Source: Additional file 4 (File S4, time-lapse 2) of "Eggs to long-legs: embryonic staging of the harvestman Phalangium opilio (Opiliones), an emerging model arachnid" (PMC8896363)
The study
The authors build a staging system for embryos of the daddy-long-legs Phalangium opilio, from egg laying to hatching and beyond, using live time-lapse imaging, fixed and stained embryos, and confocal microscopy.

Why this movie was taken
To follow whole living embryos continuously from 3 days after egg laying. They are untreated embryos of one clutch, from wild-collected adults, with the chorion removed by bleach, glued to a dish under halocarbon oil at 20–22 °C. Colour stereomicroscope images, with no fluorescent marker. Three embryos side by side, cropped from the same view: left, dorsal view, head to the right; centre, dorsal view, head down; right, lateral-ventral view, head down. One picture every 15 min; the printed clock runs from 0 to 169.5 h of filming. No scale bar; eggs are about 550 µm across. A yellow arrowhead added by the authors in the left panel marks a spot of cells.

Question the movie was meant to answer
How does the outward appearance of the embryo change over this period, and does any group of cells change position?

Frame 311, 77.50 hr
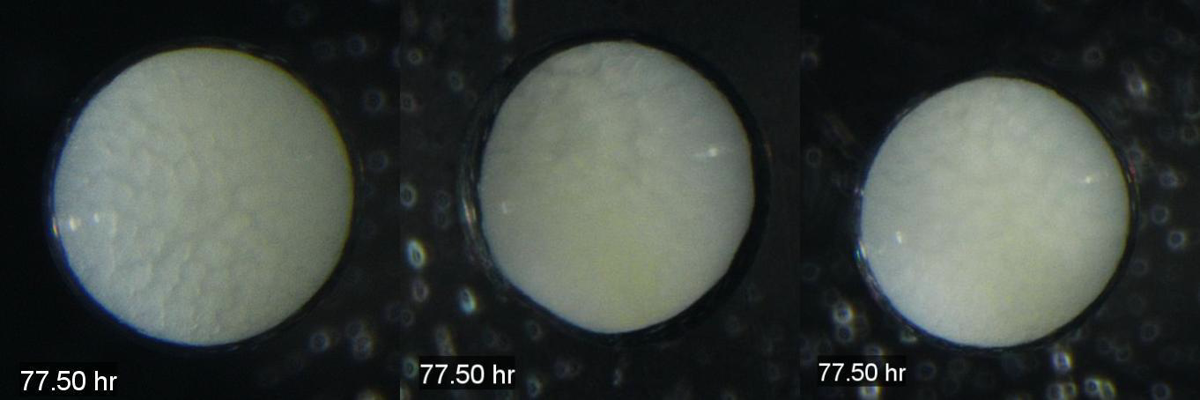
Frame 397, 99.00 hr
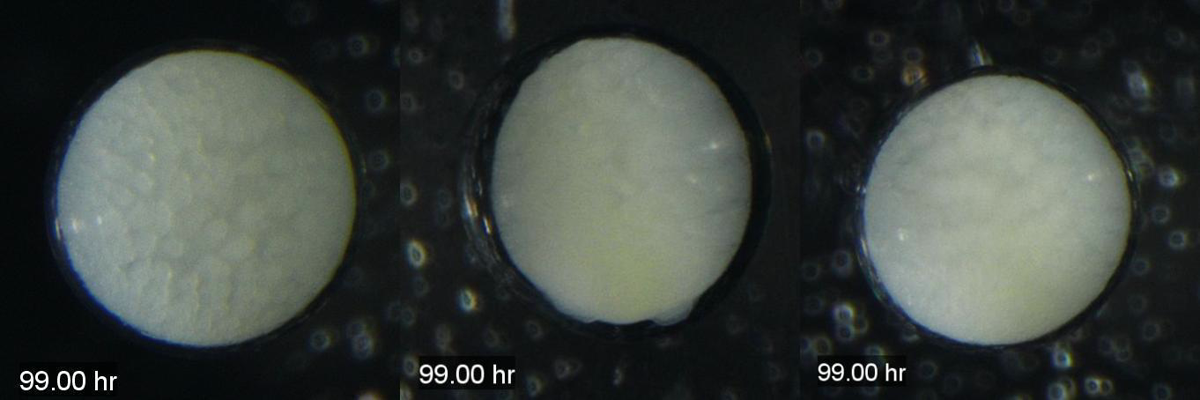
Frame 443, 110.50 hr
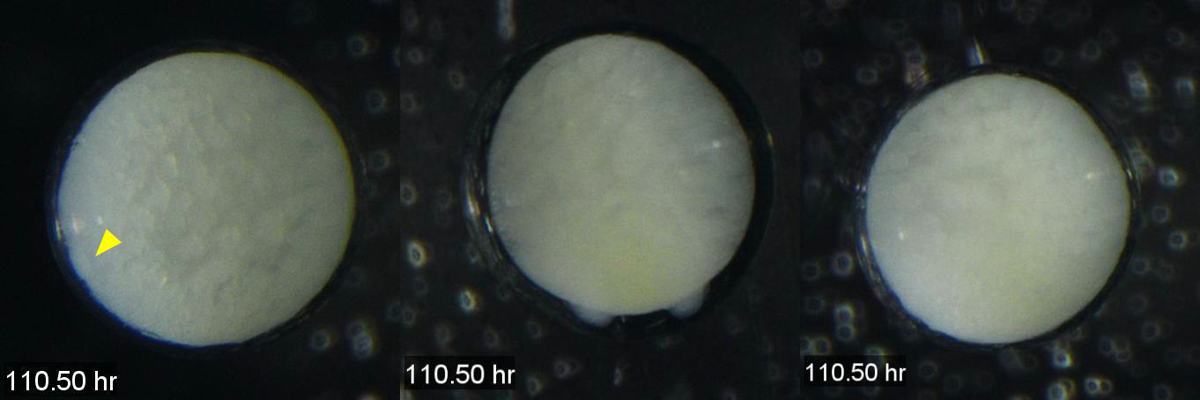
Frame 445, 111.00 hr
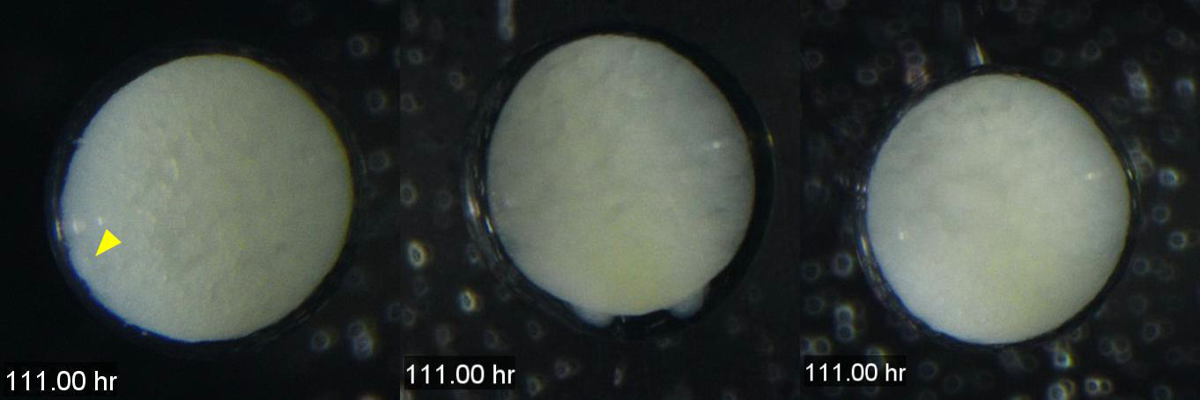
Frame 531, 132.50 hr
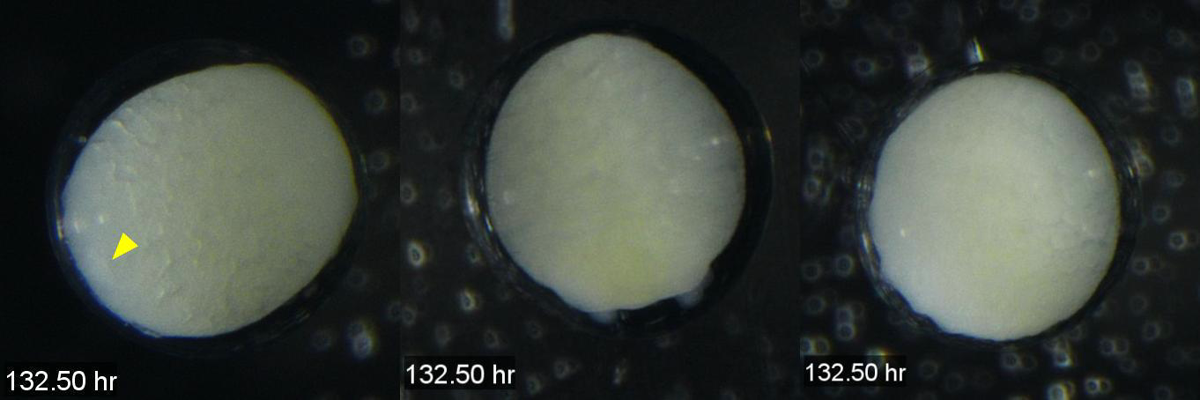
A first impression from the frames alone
Embryos lose volume in abrupt steps, and the left one partly refills between steps. Seen: the left embryo draws in at about 111 h, regains about 1% in diameter by 122 h, and drops again at 122-123, 127-128.5, 149-150 and 160-163 h. The centre embryo steps at 70.5-73 and 94-95 h. The membrane stays in place and the major steps are not shared between siblings, so a dish-wide disturbance is unlikely. Established: some fluid-filled embryos fill slowly and collapse suddenly when a stretched epithelium leaks or contracts. Inference: the thin surface layer may act as a pump with a rupture or contraction threshold, moving fluid into the perivitelline space. Bleaching and oil could also cause leakiness. The repeated rise and fall is not described in the background.

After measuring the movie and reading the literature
Harvestman embryos shrink in steps, rarely refilling
While fluid gathers between harvestman embryos and their egg membrane, all three embryos in this film shrink in sudden steps of about half an hour to three hours, usually with their bumpy surface flattening, and in only 5 of 31 steps does the embryo clearly swell again before the next one.

Harvestman embryos at first fill the vitelline membrane, then draw away from it as the perivitelline space forms. The first reader saw this happen in jumps, with one embryo partly refilling. The jumps are real; the refilling is real but uncommon. What drives them was not tested and cannot be from these files.

For about 60 h all three embryos shrink slowly and evenly by 4-5% of projected area. Then the traces become staircases: 31 steps, 12 left, 13 centre and 6 right. The left embryo loses 5% in one hour at 110.5-111.5 h, regains about 2.2% over ten hours and falls again at 122-123 h. Overall a clear refill followed 5 of 31 steps. Fast falls have no counterpart in fast rises (55 overlapping one-hour windows against 0), and the asymmetry is absent in the early phase.

Ordinary causes were checked. The membrane stays still, background does not change, and no synchrony among siblings was detected, though that test is weak and two embryos dipped together about 100-101 h. Surface motion in the left embryo at 111 h converges rather than rotates; the centre embryo's motion is mixed. No edge bulged outward in nine tested steps. A sector already clear of the membrane still jumped, against simple peeling.

The cobbled surface also flattens. Bump contrast was lower after 27 of 31 steps and after 9 of the 11 largest, while pixel-scale contrast did not change. This suggests a change in surface pressure or tension.

File S3, from a second clutch, gives mixed support: significant asymmetry in 2 of 3 embryos, refill after 2 of 25 events, and a clear relief link in one embryo only. Two embryos made their first large draw-in smoothly. Stepping recurs but is not obligatory.

The best account is ordinary perivitelline space formation carried out in bursts. Total volume loss is a strong inference from geometry; loss in any one step is less certain from one view. A threshold leak and an active contraction remain about equally plausible. Stress from bleach and oil cannot be dismissed: 7 of 10 and 5 of 12 embryos developed normally.

The source paper reports the space appearing and expanding but not its stepwise course. The nearest work, on a tarantula, describes a contraction that opens the space; fill-and-release cycles are known in Hydra and the fish ear. I rate this a new case of a known kind.

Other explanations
1. Rotation or shape change at constant volume. For: one projection per embryo; body axis and limb buds changing; S3 has 2 rise windows over 0.8% against 55 falls. Against: cumulative loss too large, no outward sector in 9 tested steps, convergent flow in L at 110-111 h. Centre-embryo flow has rotational parts, so rotation may add to steps there. About 0.15 for major steps.

2. Peeling from the vitelline membrane. For: steps uneven around the outline; C's first steps are strongest on two sides. Against: in L a sector with a gap of about 14 px before 111 h still jumps, and the outline partly refills. Tested directly only in that sector. About 0.15 as main cause.

3. Dish-wide jolt, focus, light or temperature. For: shared L and R dip at 100-101.5 h. Against: background and pixel-scale contrast unchanged, no synchrony detected. Temperature was not recorded frame by frame. About 0.05 overall.

4. Segmentation artefact. Two edge methods agree and large steps are visible by eye. Below 0.02; small events near the 0.8% cut in C and S3 are less secure.

5. Preparation stress. For: only 7 of 10 (S4) and 5 of 12 (S3) embryos developed normally. Against: the embryos shown keep developing. Not separable from the main account with these files.

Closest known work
NEAREST: PMC7128004 (opened in part), tarantula Acanthoscurria: the embryo contracts at the start of stage 2 and a space filled with perivitelline fluid appears, with two modes in two species. Same: arachnid embryo draws in and the space forms. Differs: earlier stage; passages read give no repeated steps, refill or size trace. What is left as new: the stepwise kinetics, the linked loss of surface relief and the occasional partial refill, in a harvestman.

PMC4982120 (opened in part), spider Parasteatoda: contraction at the end of stage 2 opens the space and survives transcription block. Same kind of event, no stepwise trace in passages read.

PMC8664257 (opened in part), Hydra spheroids: osmotic inflation, rupture, deflation. Same slow-rise, fast-fall form as the few refills here; cause tested there, not here.

PMC6008045 (opened in part), zebrafish endolymphatic sac: slow inflation, rapid deflation through a relief valve with a shown breach. Same form; no breach shown here.

PMC9574639 (opened in part), chelicerate extraembryonic tissue: dorsal field in Opiliones; no relevant kinetics in passages returned.

PMC6993169, PMC11247853 (abstracts only): mammalian blastocyst collapse.

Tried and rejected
Egg jumps about 53, 57 and 75 h: membrane and embryo move together, so not shrinkage. Synchrony: not detected, weak test. A first background measure rose at 111 h because it included embryo tops; true background is flat. Claim that relief falls at every large step: rejected by counting, 9 of 11. Claim of a regular refill cycle: rejected as general, 5 of 31. Flattening as proof of contraction: rejected, since pressure loss could also do it. Relief coupling as a feature of all embryos: rejected, absent or weak in S3 centre and right. L flow over the ten-hour refill and centre-embryo flow: not reliable as strain evidence.

